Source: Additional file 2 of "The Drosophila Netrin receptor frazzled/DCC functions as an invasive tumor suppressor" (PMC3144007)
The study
The authors make patches (clones) of cells lacking frazzled (fra), the Drosophila Netrin receptor and homologue of human DCC, in the developing eye-antennal disc of larvae, and examine how the mutant cells behave.

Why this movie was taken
Most of the work uses fixed, stained discs; this is one of two live recordings of mutant cells. Third-instar larvae were dissected and the tissue placed in saline under a coverslip. Clones homozygous for the null allele fra4 were made with eyFLP and the MARCM system, so that mutant cells also express the caspase inhibitor P35 and GFP (green); other tissue is unlabelled and appears black. The view is of the ventral portion of the eye disc and the area just outside it; the disc outline is not visible. Single panel, confocal microscope, labelled 55×, one image every 5.0 s for about 2.5 min (28 frames in this file). No scale bar or clock is shown.

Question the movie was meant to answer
What do GFP-labelled fra mutant cells in and near the disc do over a few minutes, and do their positions or shapes change?

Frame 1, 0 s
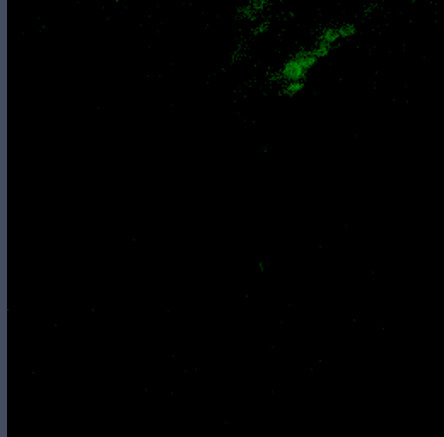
The eye disc is a folded epithelial sac in which columnar cells are held together by apical adherens junctions and rest on a basement membrane, so a cell normally keeps its neighbours and its place. Frazzled is a transmembrane Netrin receptor, best known for guiding axons through the actin cytoskeleton. Its vertebrate homologue DCC has also been linked to tumour suppression, partly because it can promote caspase-dependent death when unbound by ligand. Here, eyFLP recombination has made cells that lack functional Frazzled, and MARCM lets those cells alone express GFP and P35. Because P35 blocks effector caspases, mutant cells that might otherwise die can persist, and the recording asks whether they stay put, change shape or move.

At the start, the labelled mutant cells form a compact, elongated, irregular group with fainter patches beside it, consistent with clonal tissue partly in the focal plane. Single cell borders are not resolved. Most of the remaining field lacks GFP, but it may contain unlabelled tissue as well as the space outside the disc. One small, faint, elongated signal lies well apart from the group; it could be a thin part of a mutant cell, a detached cell or a fragment. A single frame cannot show whether anything is moving.

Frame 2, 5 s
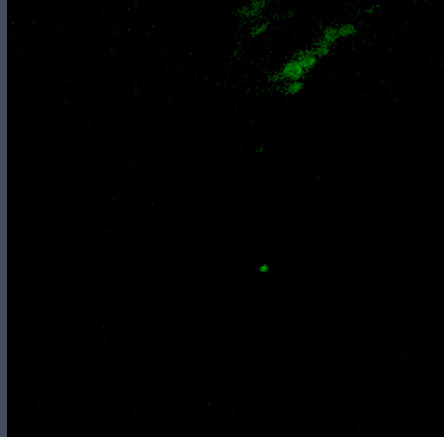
The isolated GFP-positive body has most likely shifted in depth or changed shape, because new GFP cannot be made and matured in 5 s. At almost the same place, its faint, curved sliver has become a brighter, compact, slightly angular spot. The simplest reading is that more of one labelled object now lies in the optical section, either because it rose or tilted, or because it drew its contents together by actomyosin contraction, which can act within seconds. The spot is far smaller than the clone, so it could be one small mutant cell or a fragment of one. P35 would favour survival of a detached cell, but this frame does not show that it is alive or crawling.

The main mutant group keeps its outline and position, so the tissue as a whole has not drifted noticeably and the change is local to the isolated body. A much fainter speck between the two is too close to the noise to interpret.

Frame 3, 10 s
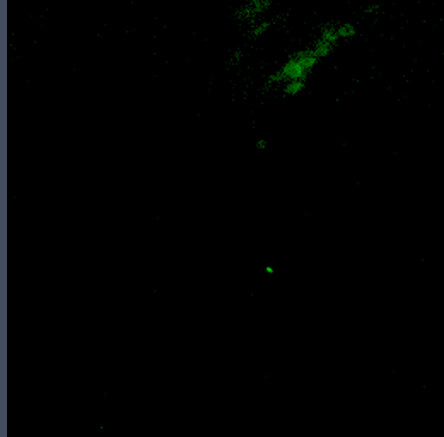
The isolated GFP-positive body is now moving sideways as well as changing form: it has shifted by a little less than its own length, while the main mutant group has stayed in place, so neither stage drift nor bulk tissue movement explains it. It has also gone from angular to a smaller, brighter oval, as expected if a detached body is turning or its contents are gathering into the focal plane. If it is a few micrometres long, this pace would be fast for actin-driven crawling, which usually covers micrometres per minute. Tumbling or being carried in the saline is therefore at least as likely as active migration, and one step cannot separate them.

The faint speck between this body and the clone, which I set aside as near noise, now looks like a real object: it has become a dim, roughly ring-shaped patch near the same spot. It is probably a second mutant cell or fragment entering focus, with less GFP at its centre.

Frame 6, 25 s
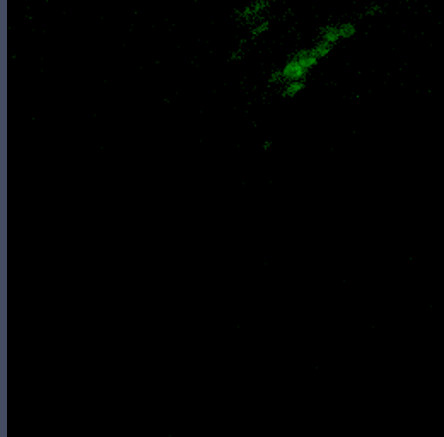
The isolated GFP-positive body has most likely moved out of the optical section. It dims by 15 s, partly recovers by 20 s and is gone by 25 s, while the clone stays labelled. Bleaching would not allow that recovery, and new GFP cannot mature so quickly, so repeated movement or tilting in depth fits best. Lysis with loss of GFP at the last step cannot be excluded. Within the plane, the body first moves toward the clone by nearly its own length, a step as large as the previous one, and then about halfway back. This reversal weakens the case for directed crawling and favours a loose cell or fragment jostled in the saline, although a tethered cell changing shape could look similar.

The dim second body also shifts, by somewhat less than half its width, mostly between 15 and 20 s, and its ring gives way to a smaller, patchy signal, probably as less of it stays in focus. Its finest pattern is partly set by video compression, so the patches need not be membrane. The main mutant group holds its place, as expected of cells still attached to tissue.

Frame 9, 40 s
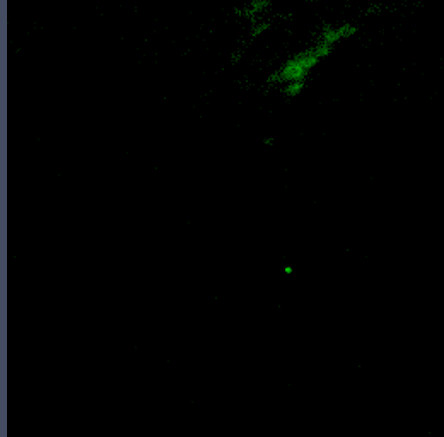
The isolated GFP-positive body has most likely come back into the optical section after travelling sideways while out of view. By 35 s it is bright again, a little over two body lengths to the side of where it was last seen at 20 s and at about the same distance from the clone. A near-noise trace at 30 s lies about midway. The gap matches the pace of its earlier steps, so one object that kept moving is the simplest reading, and GFP matures too slowly for a new one to have switched on. If so, the 25 s disappearance was not lysis. A second body drifting into view cannot be ruled out.

The body is compact and nearly round, as expected if cortical actomyosin tension rounds up a cell without firm attachments, although a membrane-bound fragment would look similar. Between 35 and 40 s it shifts about two-thirds of its width, mostly away from the clone. Meanwhile the dim second body fades, partly recovers and ends slightly nearer the clone, so the two do not simply share one drift. Independent jostling or active shape change could each explain this. The main mutant group remains in place.

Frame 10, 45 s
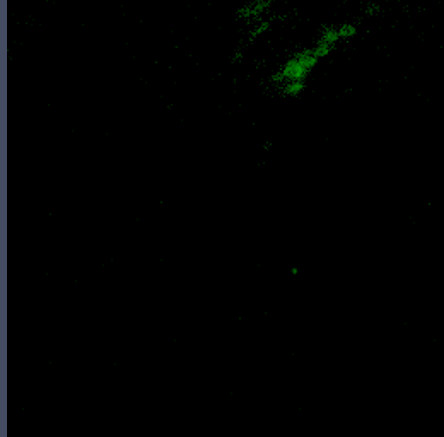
The isolated GFP-positive body is being displaced again, this time by about its own width in 5 s, about half as far again as its previous step. It moves mostly sideways relative to the clone rather than farther from it. It stays compact and nearly round, with no visible leading protrusion or trailing tail, although thin processes could go undetected at this signal level. If it is a small cell a few micrometres across, this pace is tens of micrometres per minute, well above typical crawling. That favours a loosely held cell or fragment carried or rolled by the saline, but the missing scale bar leaves this a guess.

The body also loses about two-thirds of its signal and looks slightly smaller, probably because it is leaving the optical section again. The dim second body fades to a few specks. Its apparent shift away from the clone, by about a third of its width, takes it back to its 25 s place, as a jostled or tethered object might move, but the signal is weak. The main mutant group again holds its place.

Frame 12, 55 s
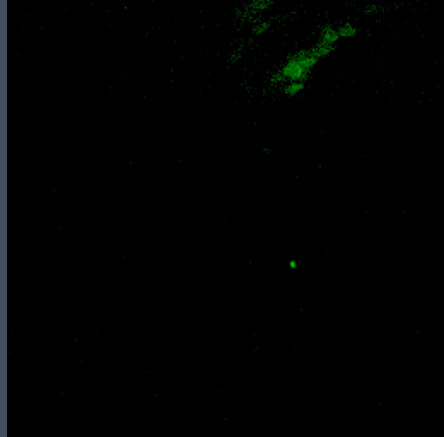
The isolated GFP-positive body now moves back toward the main mutant group, by about its own length in 10 s, with most of the shift in the second half. At 50 s it is dim and patchy, and by 55 s it is brighter than at 45 s, so it has probably dipped partly out of the optical section and returned.

It reappears as a smooth oval with its long axis roughly along its path. That could be a small cell elongating as it pushes forward, as in amoeboid motility, where cortical contraction drives the cell along. A rigid oval body turning on its side would look the same, and no protrusion is resolved. The body moved away from the clone earlier, then sideways, and now toward it, so persistent, directed migration is still not shown.

The second body remains faint near its old place, while the clone stays put, so this movement belongs to the isolated body rather than to the tissue or stage.

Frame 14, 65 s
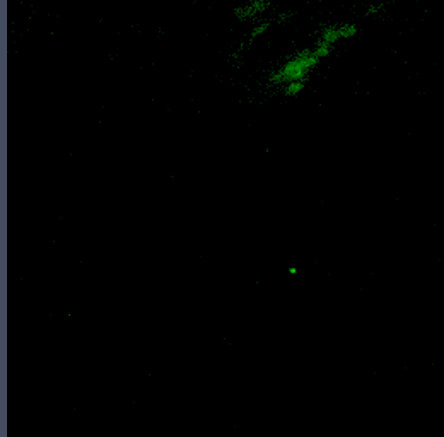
The isolated GFP-positive body reverses, moving away from the main mutant group by nearly its own length and so giving up almost all of its recent approach; it ends close to where it lay at 45 s. Going out and back within 20 s is what a jostled or loosely tethered object would do. The body changes shape first: by 60 s the oval that pointed toward the clone has become broader and blunter with little displacement, and most of the movement follows between 60 and 65 s.

It ends as a compact body lying across its path. A cell pushing forward would more likely stretch along its path, so this weakens the suggestion that it elongates along its direction of travel. A tumbling fragment or rounded cell fits well. A living cell whose actomyosin cortex contracts and then relaxes along another axis remains possible. Its slightly squared edge falls on a compression boundary, so it is not evidence of a protrusion.

The dim second body shrinks to a single speck, probably as it leaves focus. The clone stays put, so the reversal is not tissue drift.

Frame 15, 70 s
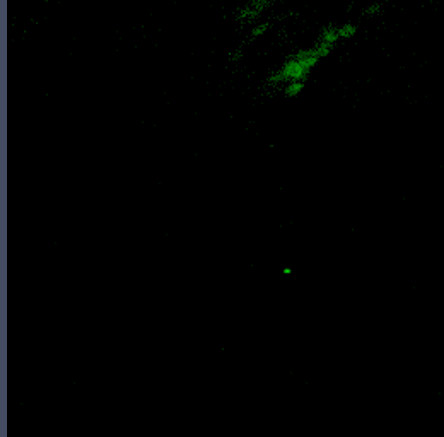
The isolated GFP-positive body changes course again, moving sideways by nearly its own length in 5 s while staying about the same distance from the main mutant group. It is now a smooth, slightly flatter oval of similar brightness, so most of it probably stays in the optical section this time.

The long axis has changed little since 65 s, but the body now travels along it rather than across it. A cell whose actomyosin cortex had set up a new front-rear axis before moving could do this, so active motility regains some ground. One match is weak evidence, though: a passive oval carried by the saline would sometimes line up with its path by chance, and neither end shows a protrusion.

The dim second body, if its speck is the same object, shifts slightly toward the clone and in the opposite sideways direction, which argues against one uniform current carrying both. The clone holds its place.

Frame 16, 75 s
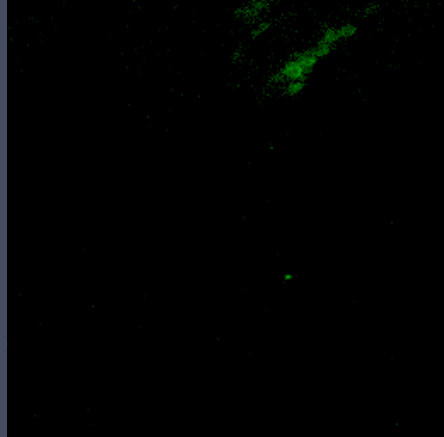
The isolated GFP-positive body turns again and moves away from the main mutant group, by a little less than its own length in 5 s. Its path is now roughly at right angles to the previous step, and the body lies mostly across it. The alignment at 70 s therefore did not last, which weakens the case for a stable front-rear axis and again favours jostling or tumbling. An amoeboid cell that repolarises every few seconds remains possible.

The smooth oval has become blunter and slightly dimmer, with one small corner pointing obliquely forward and a very faint speck just beyond it. This could be a short protrusion or bleb pushed out by cortical contraction, but a tilting fragment could look the same, and the speck is near noise.

The dim second body brightens slightly and shifts a little away from the clone too, too small a match to show a shared current. The clone stays in place.

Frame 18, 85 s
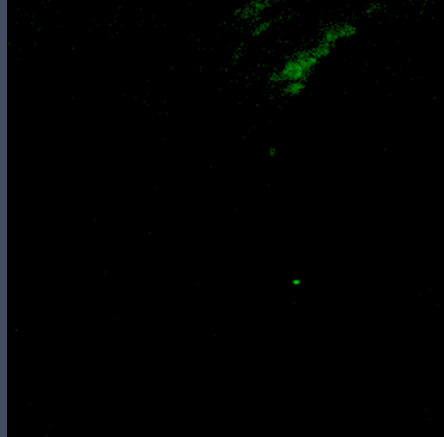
The isolated GFP-positive body has probably tilted or dipped out of the optical section and returned while still travelling. At 80 s only faint specks remain, about midway between its positions at 75 and 85 s, and by 85 s it is bright again. It covers about one and a half times its own length in 10 s, mainly sideways and a little farther from the main mutant group, which stays put. This is the same pattern as its earlier reappearance at 35 s: it fades, keeps moving and returns farther along. It returns as a smooth, flattened oval lying within about 30° of its path. The corner seen at 75 s pointed to the other side, so it was probably not a leading protrusion. Tumbling still fits well, though active shape change is possible.

The dim second body grows from a speck into a patchy ring, like its form at 10 s, so it is probably a real cell or vesicle re-entering focus. Its dimmer centre could reflect membrane-enriched GFP, because MARCM often uses a membrane-tethered form, but with so weak a signal and compressed frames this is only a guess.

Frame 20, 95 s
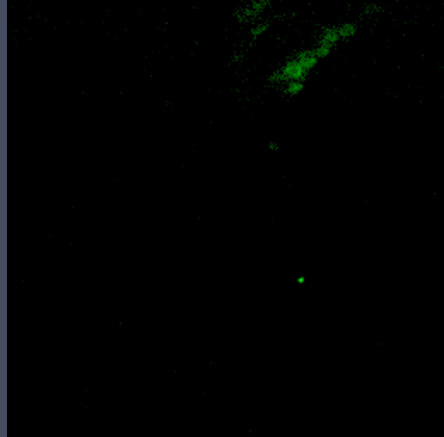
The isolated GFP-positive body pauses and turns before it moves on. By 90 s it has edged only about half its length, toward the main mutant group and slightly sideways, while its long axis swings oblique. By 95 s it has shifted sideways by about its own length and become more compact. It stays bright, so most of it probably remains in the optical section. The larger step runs within about 30° of the tilt seen at 90 s, so a cell that set its axis before moving is possible. The axis has swung further by the end of that step, however, so the body does not hold a heading, and a tumbling cell or fragment fits at least as well. A rounded cell redistributing cortical tension over seconds could look similar.

The dim second body moves toward the clone in both steps, by nearly half its length in total, as its ring becomes a few short strands and then a patchy cluster. Its sideways shifts oppose those of the bright body, again arguing against a uniform current, though local eddies, tethering or independent shape change remain possible. The clone holds its place.

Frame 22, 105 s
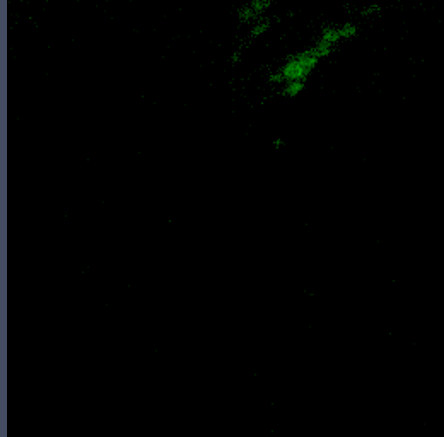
The isolated GFP-positive body has most likely dropped out of the optical section again while moving away from the main mutant group. By 100 s it has travelled about two-thirds of its length and become a smooth, only slightly elongated oval, still bright. Its long axis lies oblique to its path, by about 50°, so the body is not stretched along its direction of travel. By 105 s only two faint specks remain, nearly two body lengths farther on. If they belong to it, the body roughly kept its heading and sped up. Active migration could give such persistence, but so could a brief current in the saline. The specks are near noise, and no leading protrusion is resolved. Lysis cannot be excluded, though earlier losses of signal were followed by returns.

The dim second body barely moves by 100 s, then shifts a little under half its width, partly toward the clone, as its cluster becomes a small cross. Its arms fall on the compression pattern of the frames, so they are not good evidence of fine processes. This time its sideways shift matches the bright body's, so the opposing sideways movements noted earlier are not consistent. The clone holds its place.

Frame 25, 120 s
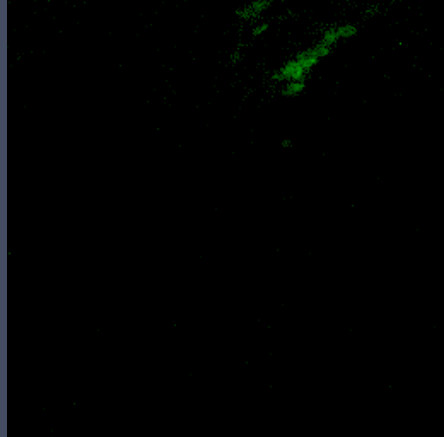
The isolated GFP-positive body has most likely stayed below or above the optical section, apart from its edge. At 110 s a thin sliver, brighter than the 105 s specks, lies close to them, and a barely detectable trace remains there at 115 s, so the specks were probably real and the body's rapid run away from the clone has stalled. By 120 s nothing is detectable. Sinking deeper into the saline would explain this, but lysis or dispersal is now harder to dismiss.

The dim second body first wavers around its place, then shifts sideways by about half its width or slightly more between 115 and 120 s, coming only slightly nearer the clone. Its cross becomes two oblique streaks, a compact cluster and then a faint ring. Arms that come and go within 5 s in compressed frames are probably a weak optical slice through one object rather than stable processes, although rapid blebbing remains possible. The main mutant group keeps its place, as attached cells would.

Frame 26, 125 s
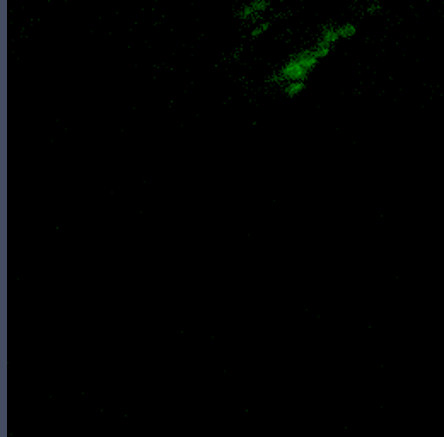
The dim second body has most likely slipped out of the optical section too: its faint ring is gone by 125 s, and the brighter isolated body has not returned. With both absent, the free mutant cells or fragments may have sunk, or the focal plane may have shifted slightly. The main mutant group remains labelled at similar strength, which argues against general bleaching or a large loss of focus. Lysis of the second body is possible, but it has faded and recovered before, and one blank frame cannot distinguish these outcomes.

A small speck now stands out about three body widths to the side of the ring's last position. It is not the ring displaced: a fainter speck has come and gone at this same spot since the first frames, so it is probably a nearly stationary fragment or a thin edge of labelled tissue that has come into better focus. The clone holds its place. The signal bridging its near lobe to the rest rises and falls from frame to frame with no trend, so nothing here points to cells detaching.

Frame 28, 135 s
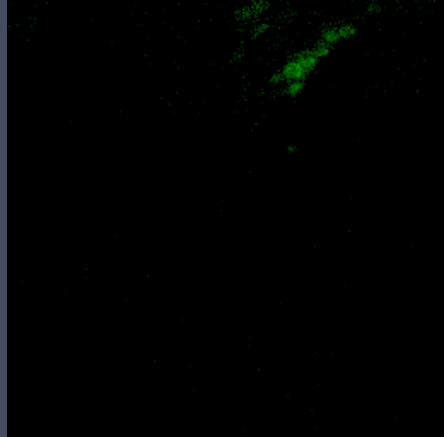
The dim second body has most likely risen back into the optical section, so its blank at 125 s was not lysis. At 130 s it is a faint set of patches around a dim centre, about half its width farther to the side and slightly farther from the clone than at 120 s. By 135 s it is a smaller, brighter cluster at almost the same place. A slight change of depth or tilt explains this best, though cortical contraction could also gather its signal.

The small stationary speck remains where it was, weak at 130 s and clear again at 135 s, as expected of a lodged fragment or a thin part of labelled tissue passing in and out of focus. The bridge of signal to the clone's near lobe stays within its usual fluctuation, so the group still holds together.

The brighter isolated body stays undetected to the end, so its fate is unknown. Over the recording, free mutant bodies changed position and apparent form within seconds while the clone held its place, but passive tumbling and active motility remain unresolved.

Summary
Disc epithelial cells are normally held in place by adherens junctions and a basement membrane. Here GFP marks cells lacking the Netrin receptor Frazzled, and P35 blocks effector caspases, so mutant cells that might otherwise die can persist. From 0 to 135 s the main mutant group kept its place and overall outline, as expected of attached tissue. A much smaller isolated body, either a detached mutant cell or a fragment, appeared as a faint sliver at 0 s, became compact, was lost at 25–30 s and returned by 35 s a little over two body lengths to the side, probably having moved on out of focus. It then mostly stepped up to about one body length per 5 s, with reversals and turns, switching between round, flattened and oblique forms. It moved away from the clone at 95–105 s, faded to traces that lasted until about 115 s and was not recovered. A dimmer second body, nearer the clone, wavered and shifted sideways; it was still present at 135 s. A third, nearly stationary speck flickered at one spot from the start. GFP maturation is too slow to explain these changes.

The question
The movie answers this partly. Positions and apparent shapes do change within seconds, but only in isolated GFP-positive bodies; the main mutant group stays put. The bright body moves clearly between 0 and 40 s and between 70 and 95 s, yet at 40 and 70 s it lies almost at the same place, so its path is not steadily directed. Its long axis follows its path in some steps and lies across it in others. Active, amoeboid motility would fit, but so would passive tumbling. The frames show neither detachment from the disc nor resolved protrusions, and without control cells they cannot attribute the behaviour to loss of Frazzled.

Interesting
1. Both free bodies end displaced toward the same side, but not together. From 0 to 95 s the bright one moves about six to seven body lengths, roughly twice what random steps of its size would typically give, while the dim one shifts less than its own width; most of the dim body's displacement, a little over two widths in all, comes later. Their sideways steps also tend to oppose each other. One uniform flow is therefore unlikely, though flow that varies with depth, or movement by the bright body itself, could add drift. Confidence is moderate; inert beads in the saline would test it.

2. One body length per 5 s has a size-dependent meaning. Brownian motion could carry a 1–2 µm fragment that far, but would be too weak for a whole cell. Confidence is low without a scale. Calibrated tracking, a nuclear marker, fixed cells and myosin or Rho-kinase inhibition would separate fragments, passive cells and active cells.

3. The paper's companion recording at 200×, captioned as the same migratory cell, shows a body of matching size (about 3.6 times larger on screen) with a thin process one to two body diameters long, too faint to resolve here. The process swings around the body while both pass in and out of focus. That favours a cell with a process over a featureless fragment, but not necessarily crawling: a process swinging freely may be trailing or tethering rather than pulling. Its caption describes extension and retraction, which loss of focus could partly mimic. Confidence is moderate; rapid z-stacks with membrane and actin markers would show whether it attaches and pulls.

